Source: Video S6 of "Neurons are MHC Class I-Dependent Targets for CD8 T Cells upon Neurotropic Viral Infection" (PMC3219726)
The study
The authors culture cortical neurons from Lewis rat embryos, infected or not with the neurotropic Borna disease virus (BDV), add CD8 T cells sorted directly from the brains of BDV-infected Lewis rats, and film how the two cell types interact, using live confocal microscopy at 37°C.

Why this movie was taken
It is the non-infected condition, for comparison with movies of BDV-infected neurons. The neurons (green) are loaded with calcein-AM, a dye that fills the inside of living cells, so somas and neurites are both visible. The CD8 T cells (red) are labelled with the lipophilic dye PKH-26; they come from infected rats, but these neurons were never infected. Single panel with a grid overlay. The clock at bottom left runs from 0 to about 1 h 5 min 31 s over 150 frames, so about 26 s per frame. Scale bar 20 µm.

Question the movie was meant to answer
How do brain-derived CD8 T cells behave on non-infected neurons, and does the shape or calcein staining of the neuronal network change, or not, while they are present?

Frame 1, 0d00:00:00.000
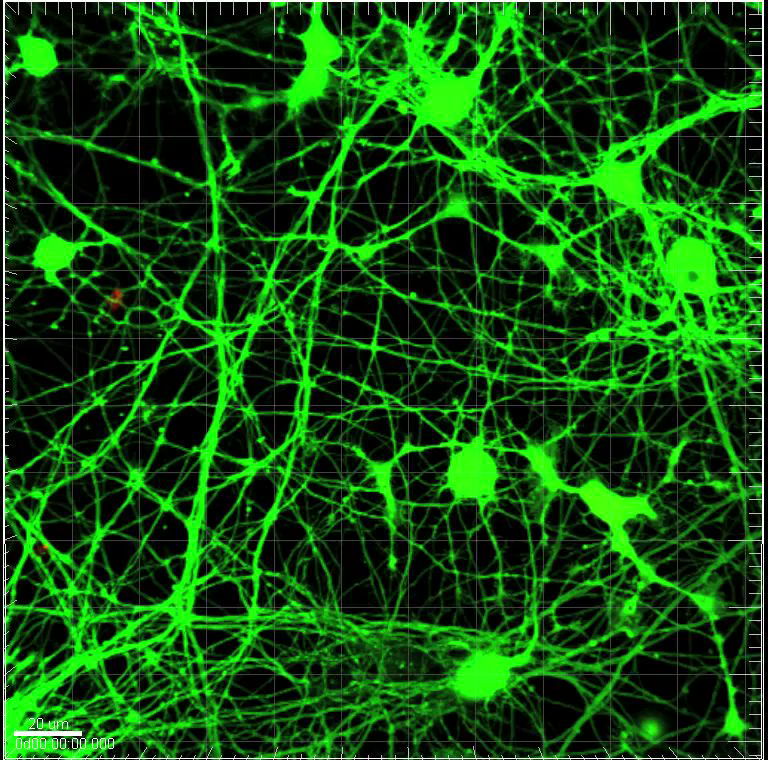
These cortical neurons form a living, intact network that CD8 T cells have barely reached. Neuronal esterases cut calcein-AM into a charged dye that only a sealed plasma membrane retains, so calcein reports both cell shape and membrane integrity. Here it fills rounded and polygonal somas, thick processes running in bundles, and a mesh of fine neurites. Most neurites are continuous; the few small swellings along the thin ones are the baseline against which any later beading should be judged.

CD8 T cells crawl over other cells, testing MHC class I molecules with their T cell receptors. A matching viral peptide normally makes them stop, form a synapse, and release perforin and granzymes or cytokines such as interferon-γ. These T cells come from BDV-infected brains, so many are probably virus-specific and already activated, but these neurons have no BDV peptides to present, and neurons generally carry little MHC class I. The experiment therefore asks whether T cells engage or harm neurons without viral antigen.

At this moment PKH-26 marks only two small, dim spots, one among neurites near a soma and one in a neurite meshwork. They are smaller than a whole T cell, so they may be cells partly outside the focal plane or labelled membrane fragments.

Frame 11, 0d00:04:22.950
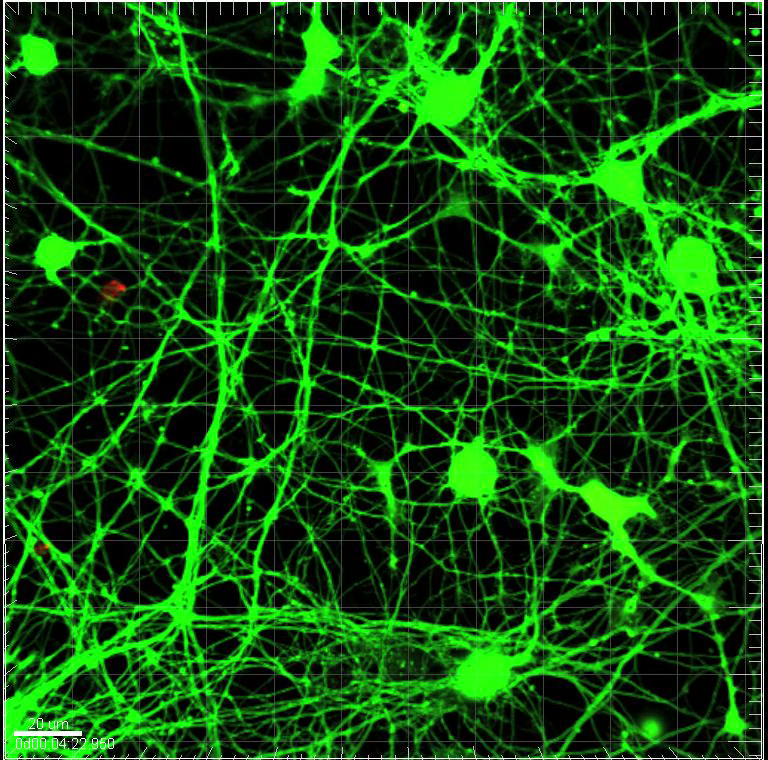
The T cell beside the left-hand soma stays among the same neurites and changes shape rather than migrating. Its PKH-26 signal grows from a small irregular spot into a brighter body about 7 µm across, and its centre shifts only 2–3 µm in over four minutes. Migrating T cells in other settings often cover several micrometres per minute, so this one is probably probing locally, with actin-driven protrusions reshaping it while adhesion holds it near the neurites. Nothing here shows that it has formed a synapse. Its size now favours a whole T cell over a membrane fragment, although some of the growth may come from a focus shift. The other labelled spot stays small and in place.

The neurons show no sign of injury: neurites beside the T cell remain continuous without new beading, and somas keep their outlines. Two small cell bodies in the upper network look dimmer, but their processes persist, so a slight focus change is likelier than calcein leaking through damaged membranes.

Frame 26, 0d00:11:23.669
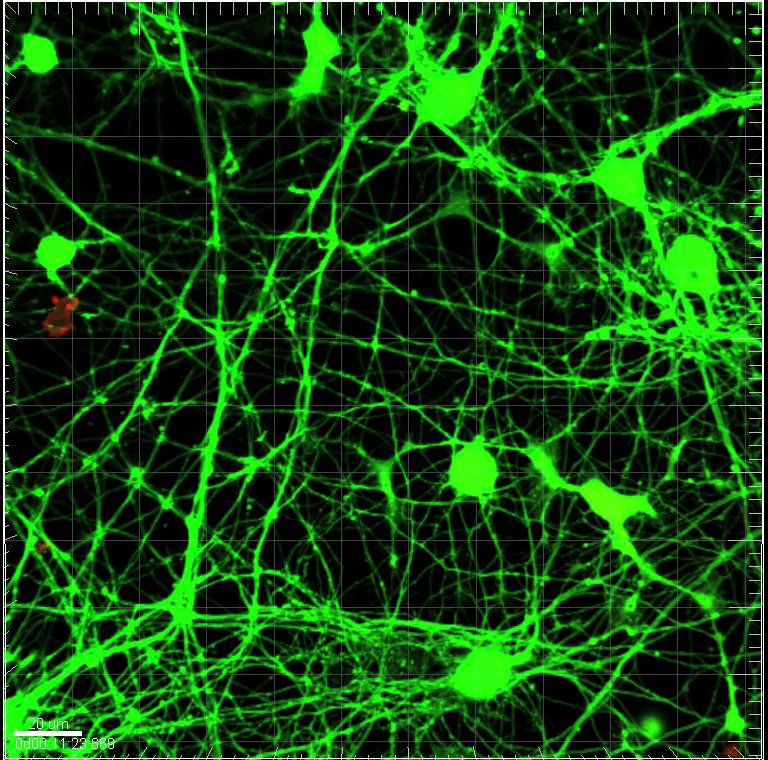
The T cell has left its local probing spot and crawled to the short process below the left-hand soma, so the earlier stay was only a pause. It first stretched out, then sent a broad body forward with a narrow tail behind, and rounded up again on arrival. It covered about 14 µm in seven minutes, with a mid-interval burst near 4–5 µm per minute before slowing. This shape suggests amoeboid crawling: actin pushing the front, myosin contraction pulling in the rear. PKH-26 now outlines a lobed cell about 10–12 µm across, partly because it has spread or entered focus more fully. Slowing beside a neuron could be contact scanning; a lasting synapse would need a longer arrest.

Some fine neurites at the T cell have shifted or now appear as short bright pieces, probably because it pushes or pulls on them, though local damage is not excluded. The nearby soma keeps its calcein. In the wider network the somas and thick processes are unchanged, and the deepest flat cell bodies only fade with a slow focus drift. Another labelled cell or fragment appears at the lower right edge, while the lower-left spot remains immobile.

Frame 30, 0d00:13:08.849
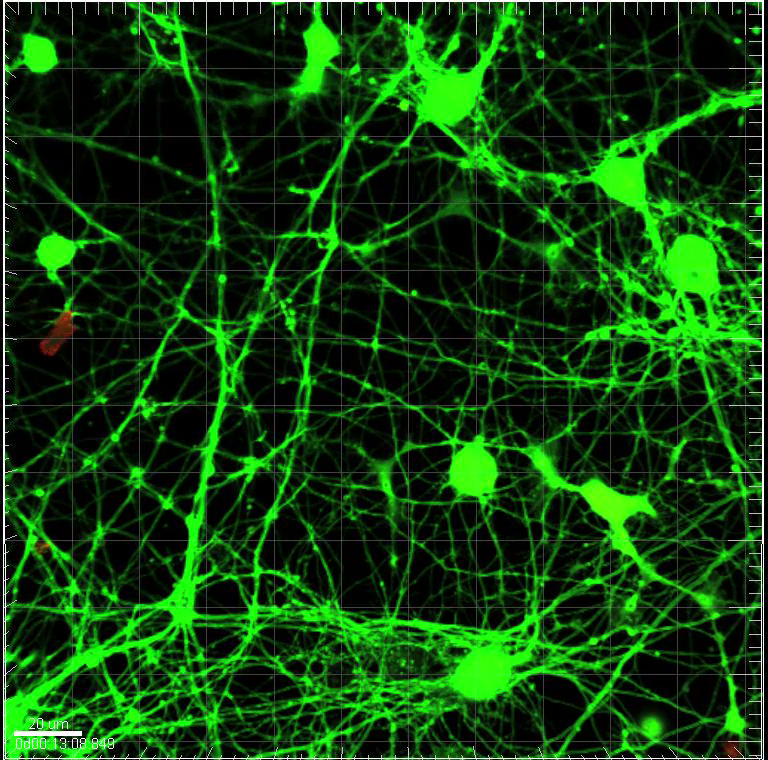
The T cell stays attached beneath the left-hand soma while the rest of its body probes the space beyond. One end remains at a junction of fine neurites. The free part first extends away from the soma, then shortens and broadens sideways, then stretches out again to about 13–14 µm long. Its centre moves only about 5 µm because its shape changes around this fixed end. Actin-driven extension and myosin contraction probably power these cycles, with adhesion holding the narrow end, perhaps a uropod (the sticky rear of a crawling T cell). Such restless reshaping suggests scanning or a delayed detachment more than a settled synapse, although under two minutes of contact cannot exclude one.

The fine neurites at the anchor now converge on the T cell's narrow end and keep their calcein, which favours mechanical displacement over the local damage considered earlier. The soma stays bright and the surrounding network unchanged. The lower-left labelled spot is still immobile, more like a fragment or inactive cell than a crawling one.

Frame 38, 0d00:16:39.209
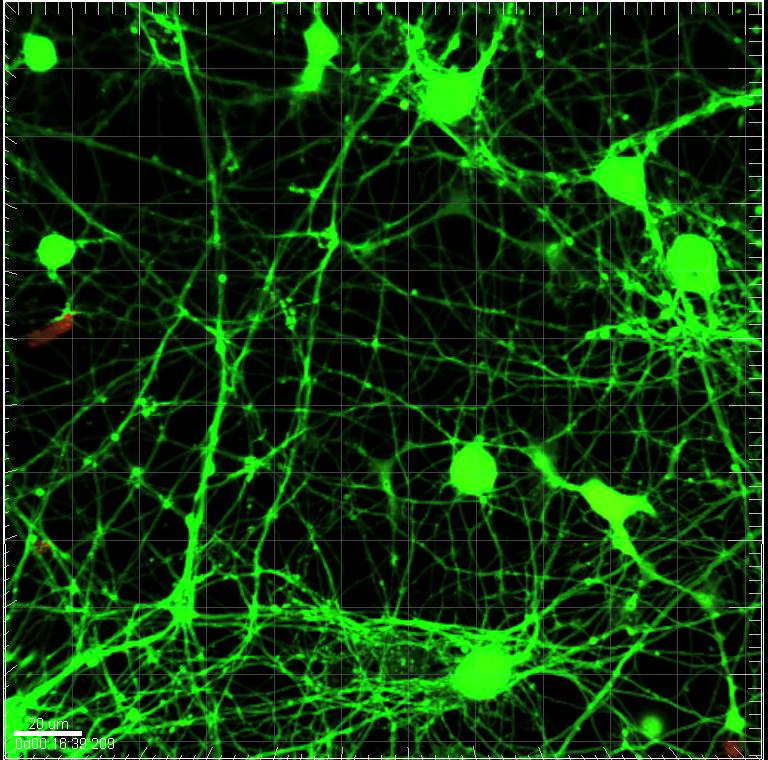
The T cell remains tethered to the neurite junction below the left-hand soma while the rest of its body repeatedly retracts and reaches out. It contracts to a compact body about 6 µm long, roughly doubles in length within about half a minute, shortens again, then extends to about 13 µm in a direction swung some 20° from before. Cortical actomyosin contraction followed by new actin-driven protrusion would explain these cycles, though some shrinkage may be the body lifting out of the focal plane.

The contact has now lasted over five minutes, so this is more than a passing touch. Yet T cells forming stable synapses usually stop and spread against the target, whereas this one keeps sending its body away from the contact. Adhesion without a strong T cell receptor stop signal is the likelier reading, though calcium or granule markers would be needed to test it.

The contacted neurites and nearby soma retain calcein. The fine mat elsewhere fades gradually and evenly, as in a slow focus drift, so freedom from beading can be judged only on the processes still in focus, which show no breaks.

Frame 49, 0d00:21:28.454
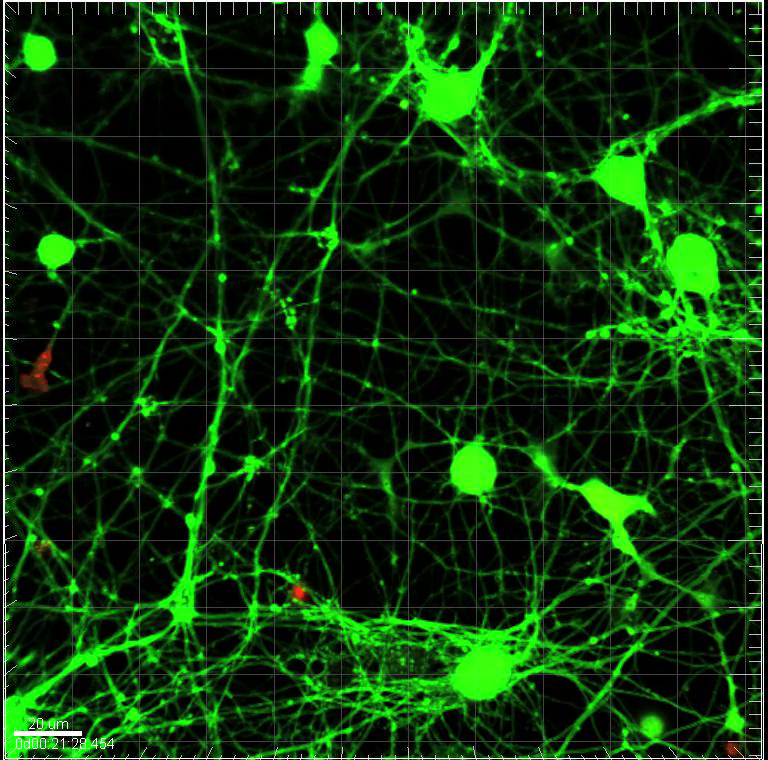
The first T cell breaks its tether-and-probe pattern but does not simply let go. Within one 26-second step its rear slips down from the old junction and the bright neurite knot there comes with it as a small calcein-filled bead. A thin calcein-filled strand then lengthens to 7–8 µm between bead and rear as the whole body shifts about 11 µm away from the left-hand soma. A strand that grows as the cell moves fits a T cell pulling adherent neurite with it better than one sliding down an existing neurite. The pull shows firm adhesion, while the continued travel is unlike the arrest of a stable synapse. The front forks into two lobes, as if choosing a new direction.

A second, brightly PKH-26-labelled T cell, probably settling into focus from above, travels about 21 µm along the lower neurite bundle in four minutes. Its fastest step, at the start, reaches about 17 µm per minute; it then pauses, moves again, and slows near an arching neurite. Its compact, rounded shape makes drift or rolling possible as well as crawling.

Somas retain calcein. The fine mat has faded further with the drifting focus, so swellings on the thicker processes stand out more, and they cannot yet be called new beading.

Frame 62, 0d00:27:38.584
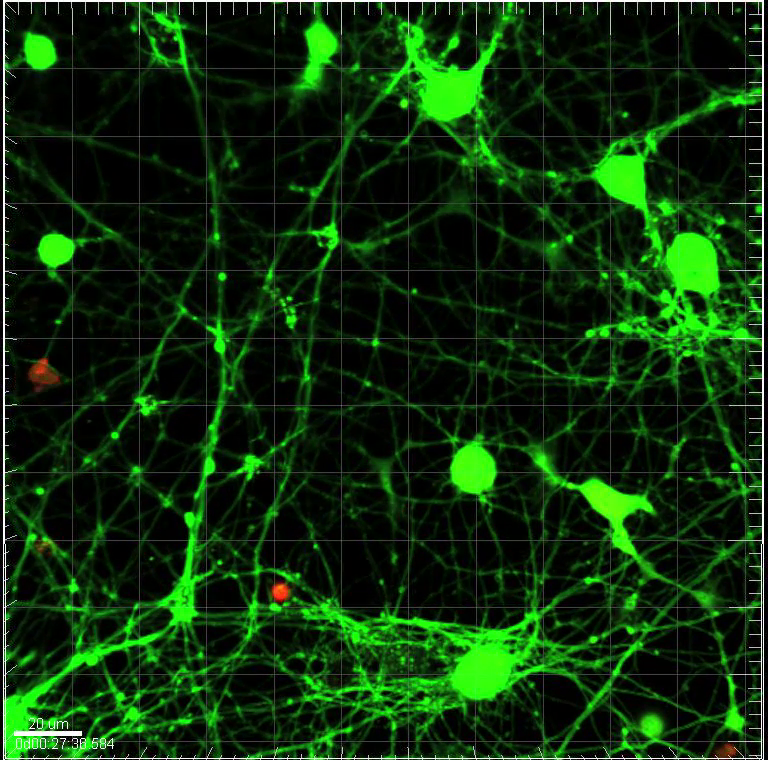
The first T cell has resumed tether-and-probe behaviour at its new site. Its rear stays near the end of the thin strand below the left-hand soma while its free end narrows, bends aside and swings back. The cell then shortens from about 13 to 8 µm, probably as cortical actomyosin contracts and pulls the body in toward the anchor. The strand stays continuous, so the cell still holds the neurite it pulled out.

The second T cell creeps about 5 µm within the first two minutes, then stops beneath the arching neurite and stays put for over four minutes. Its PKH-26 signal brightens into a round body 5–6 µm across, partly through settling into focus. Arrest could mean a synapse, but it shows no flattening or polarised spreading, so a resting or weakly adherent cell is at least as likely.

The neurites touching both T cells and the nearby somas keep their calcein and shape, so neither contact is visibly damaging so far. Most of the fine mat is now too far out of focus to judge.

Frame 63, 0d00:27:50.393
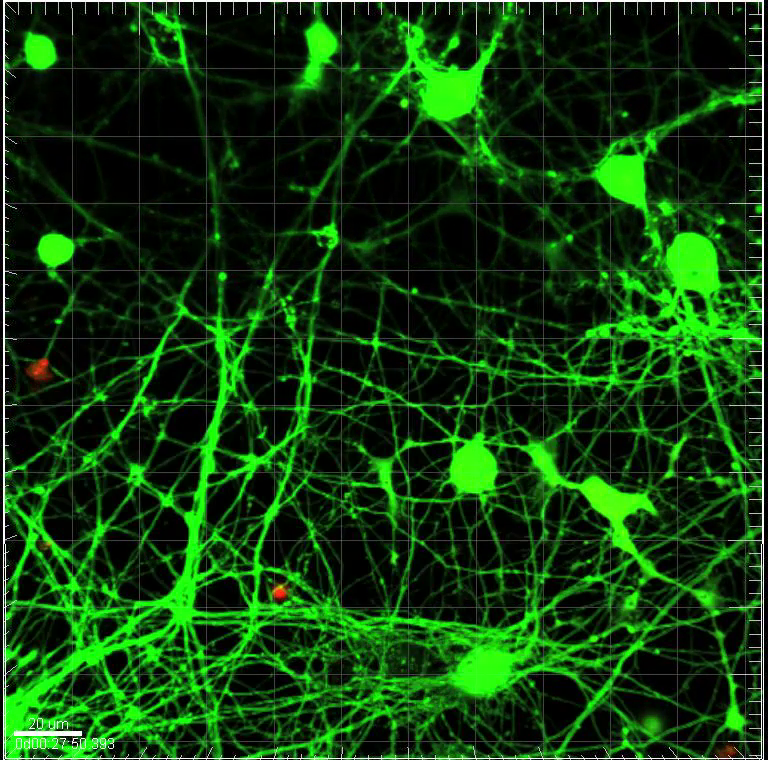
The neurons have not grown or remodelled in these 12 seconds. The sudden sharpening of fine neurites across the lower and middle network is too fast and too widespread for outgrowth or dye uptake, so the focal plane has almost certainly moved deeper into the neurite mat. The mat is revealed as dense and continuous, with unbroken bundles around the lower somas. Several rounded swellings along the thick process at left fade as this happens. They probably lie above the mat, so their loss is not recovery from beading, and later neurite changes should be judged against this new view.

Both T cells hold their positions. The first still sits at the end of its thin strand and looks more compact, about 6–7 µm across, from contraction or optical sectioning. The second remains beneath the arching neurite, which is now clearly continuous. Calcein at its rim is probably an overlapping neurite rather than dye transfer. Neither contact has visibly broken the neurites beside it.

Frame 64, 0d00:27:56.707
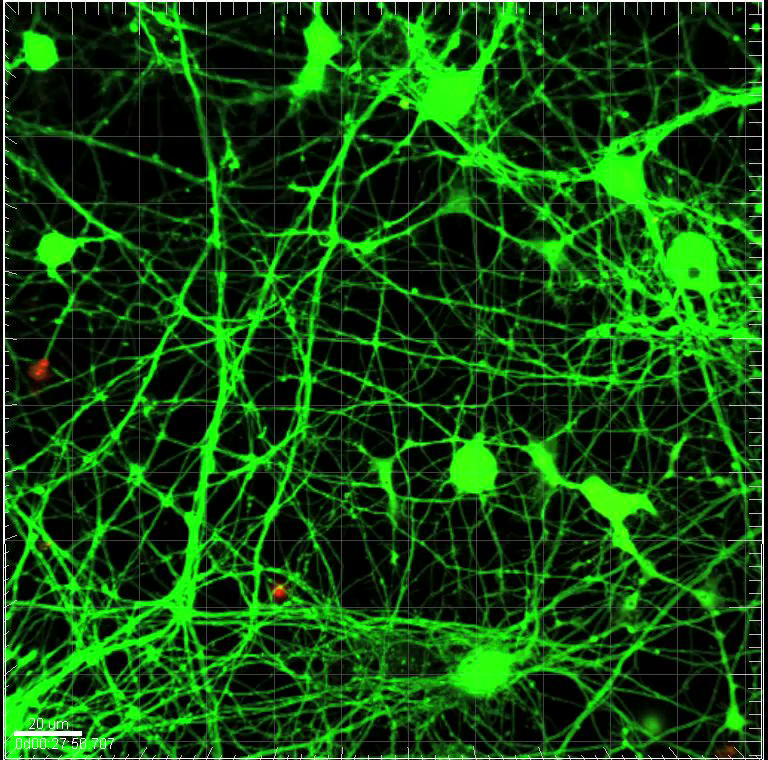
The upper network turns out to be as intact and connected as the lower one. Neurons cannot build this many processes in six seconds, so the focal plane has finished moving down into the neurite mat, now in the upper half too. A fan of neurites appears beneath the large upper soma, and a thick continuous bundle links it to its right-hand neighbour. Two faint, flat cell bodies between them are joined by an unbroken process, so their earlier dimness came from depth rather than lost calcein. The left-hand soma now shows processes at its side and base. A ring-like swelling on the central bundle gives way to an ordinary branch point, so it probably lay above it. The small calcein-poor spot in the right-hand soma is probably a nucleolus or vacuole cut by this plane, not a membrane leak.

Both T cells stay in place with little shape change, and the neurites beside them remain continuous. Six seconds is too short to distinguish arrest from a pause.

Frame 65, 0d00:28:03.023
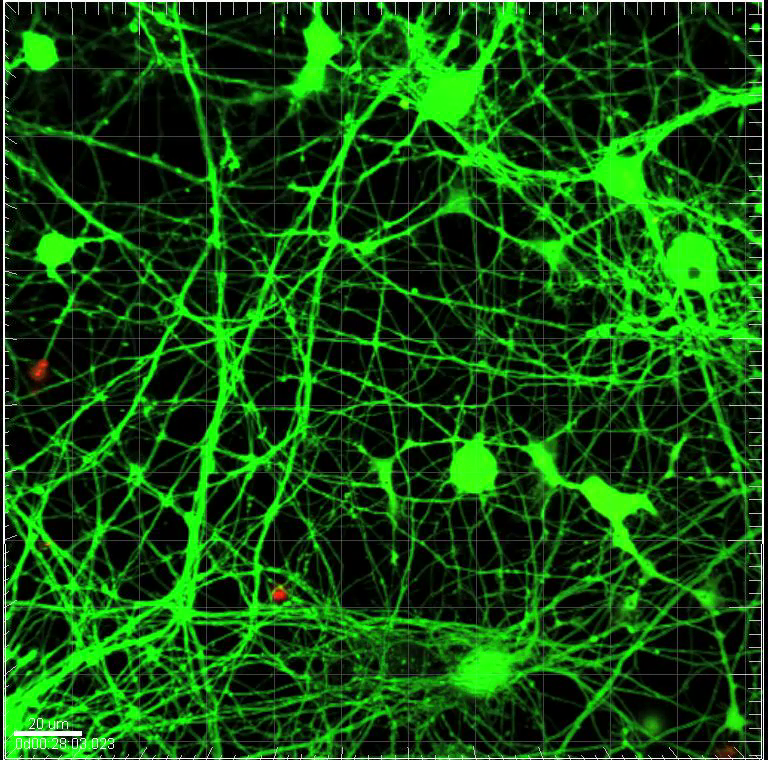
The system is essentially unchanged over these six seconds. The neurites and somas keep the same positions and calcein signal, so the focal plane has settled and this frame can serve as the new baseline for beading or breaks. The calcein-poor spot in the right-hand soma keeps its size and edge while the cell around it stays full of dye. This fits a fixed internal structure, such as a nucleolus or vacuole, rather than a spreading leak.

Both T cells hold their sites. The first looks slightly narrower and more clearly bilobed at the end of its still-continuous strand. The second looks a little fuller and rounder beneath the arching neurite, with a shift of less than 1 µm. Small cortical movements could do this, but so could slight differences in optical section, so neither counts as migration or as spreading into a synapse. The adjacent neurites remain unbroken.

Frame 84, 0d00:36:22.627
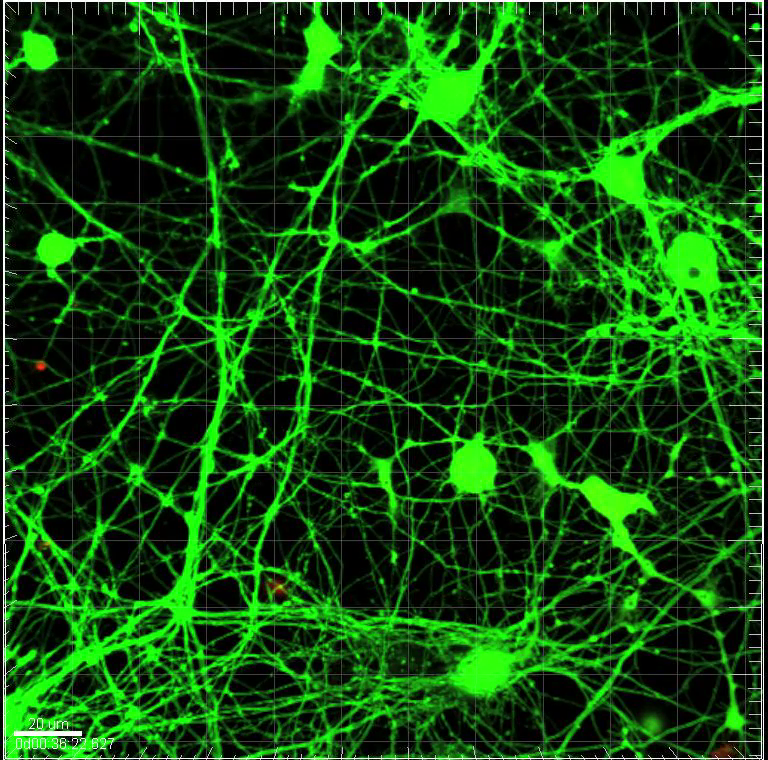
Neither T cell has left its neuronal contact site in over eight minutes, but both keep reshaping, so this is restless, local engagement rather than migration. The first stretches to a slender form, compacts and lengthens again, ending as a PKH-26 spot only about 3 µm across. A T cell cannot shrink that much by contraction, so most of its body has probably lifted out of the plane.

The second cell dims until the crossing neurites show through it. It then briefly appears as a lobed chain about 11 µm long reaching toward the thick neurite bundle, before dimming again. Actin-driven probing is likely, though a passing second cell or fragment could add to the chain.

The strand leading to the first cell is thinning below its bead. This part loses more than half of its calcein signal, while the stretch just above the bead loses about a tenth and neighbouring neurites between a tenth and a third. Focus drift may contribute but cannot explain the whole loss. Stretching under the T cell's pull, slipping of its grip, retraction of the neurite or local damage could each do so. Elsewhere somas and bundles keep their calcein and shape, with no spreading beading, so any effect of this long contact is confined to that one strand.

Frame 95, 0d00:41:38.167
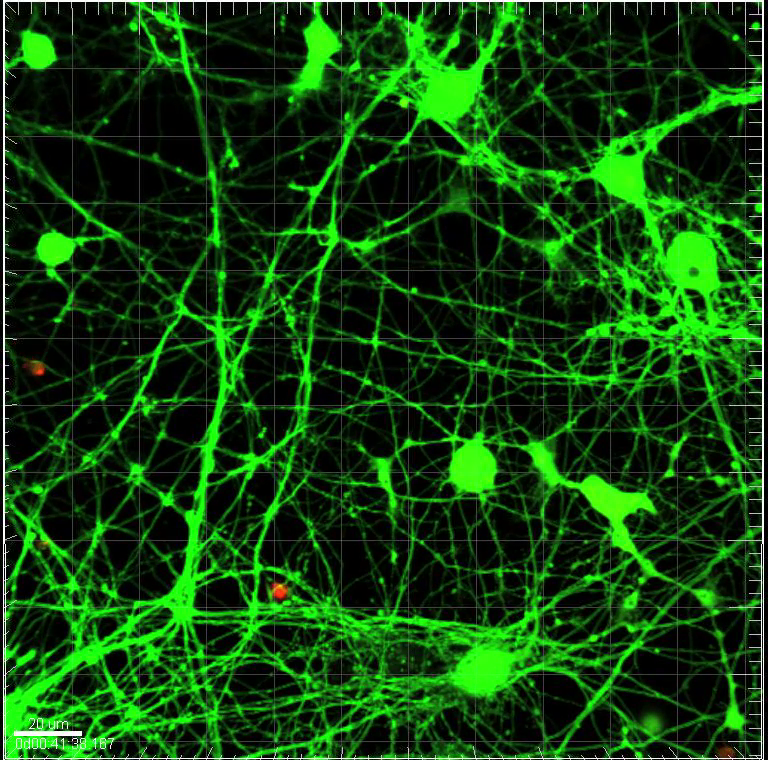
The first T cell is still anchored at the left-hand site and probing from that point. For the first two minutes only its small, bright tip shows. A dim lobe then appears within about half a minute, reaching away from the tip until the cell spans roughly 12–13 µm, and by the end it has drawn back to about 6 µm. The tip shifts only 1–2 µm throughout. This supports the earlier view that the body was out of plane while an adhesive end, perhaps the uropod, stayed attached. Actin-driven extension and actomyosin retraction probably alternate, although tilting in and out of focus could add to the effect.

The second T cell returns to a compact body about 5 µm across beneath the arching neurite and then barely moves. Its long stay there is compatible with a synapse, but it shows no spreading against the neurite.

The strand below its bead keeps fading and is now barely visible, its signal halved again while neighbouring neurites dim much less. The contact between soma and T cell through this strand is therefore probably being lost, by detachment, retraction or local damage. Elsewhere, somas and bundles retain calcein without new beading or breaks.

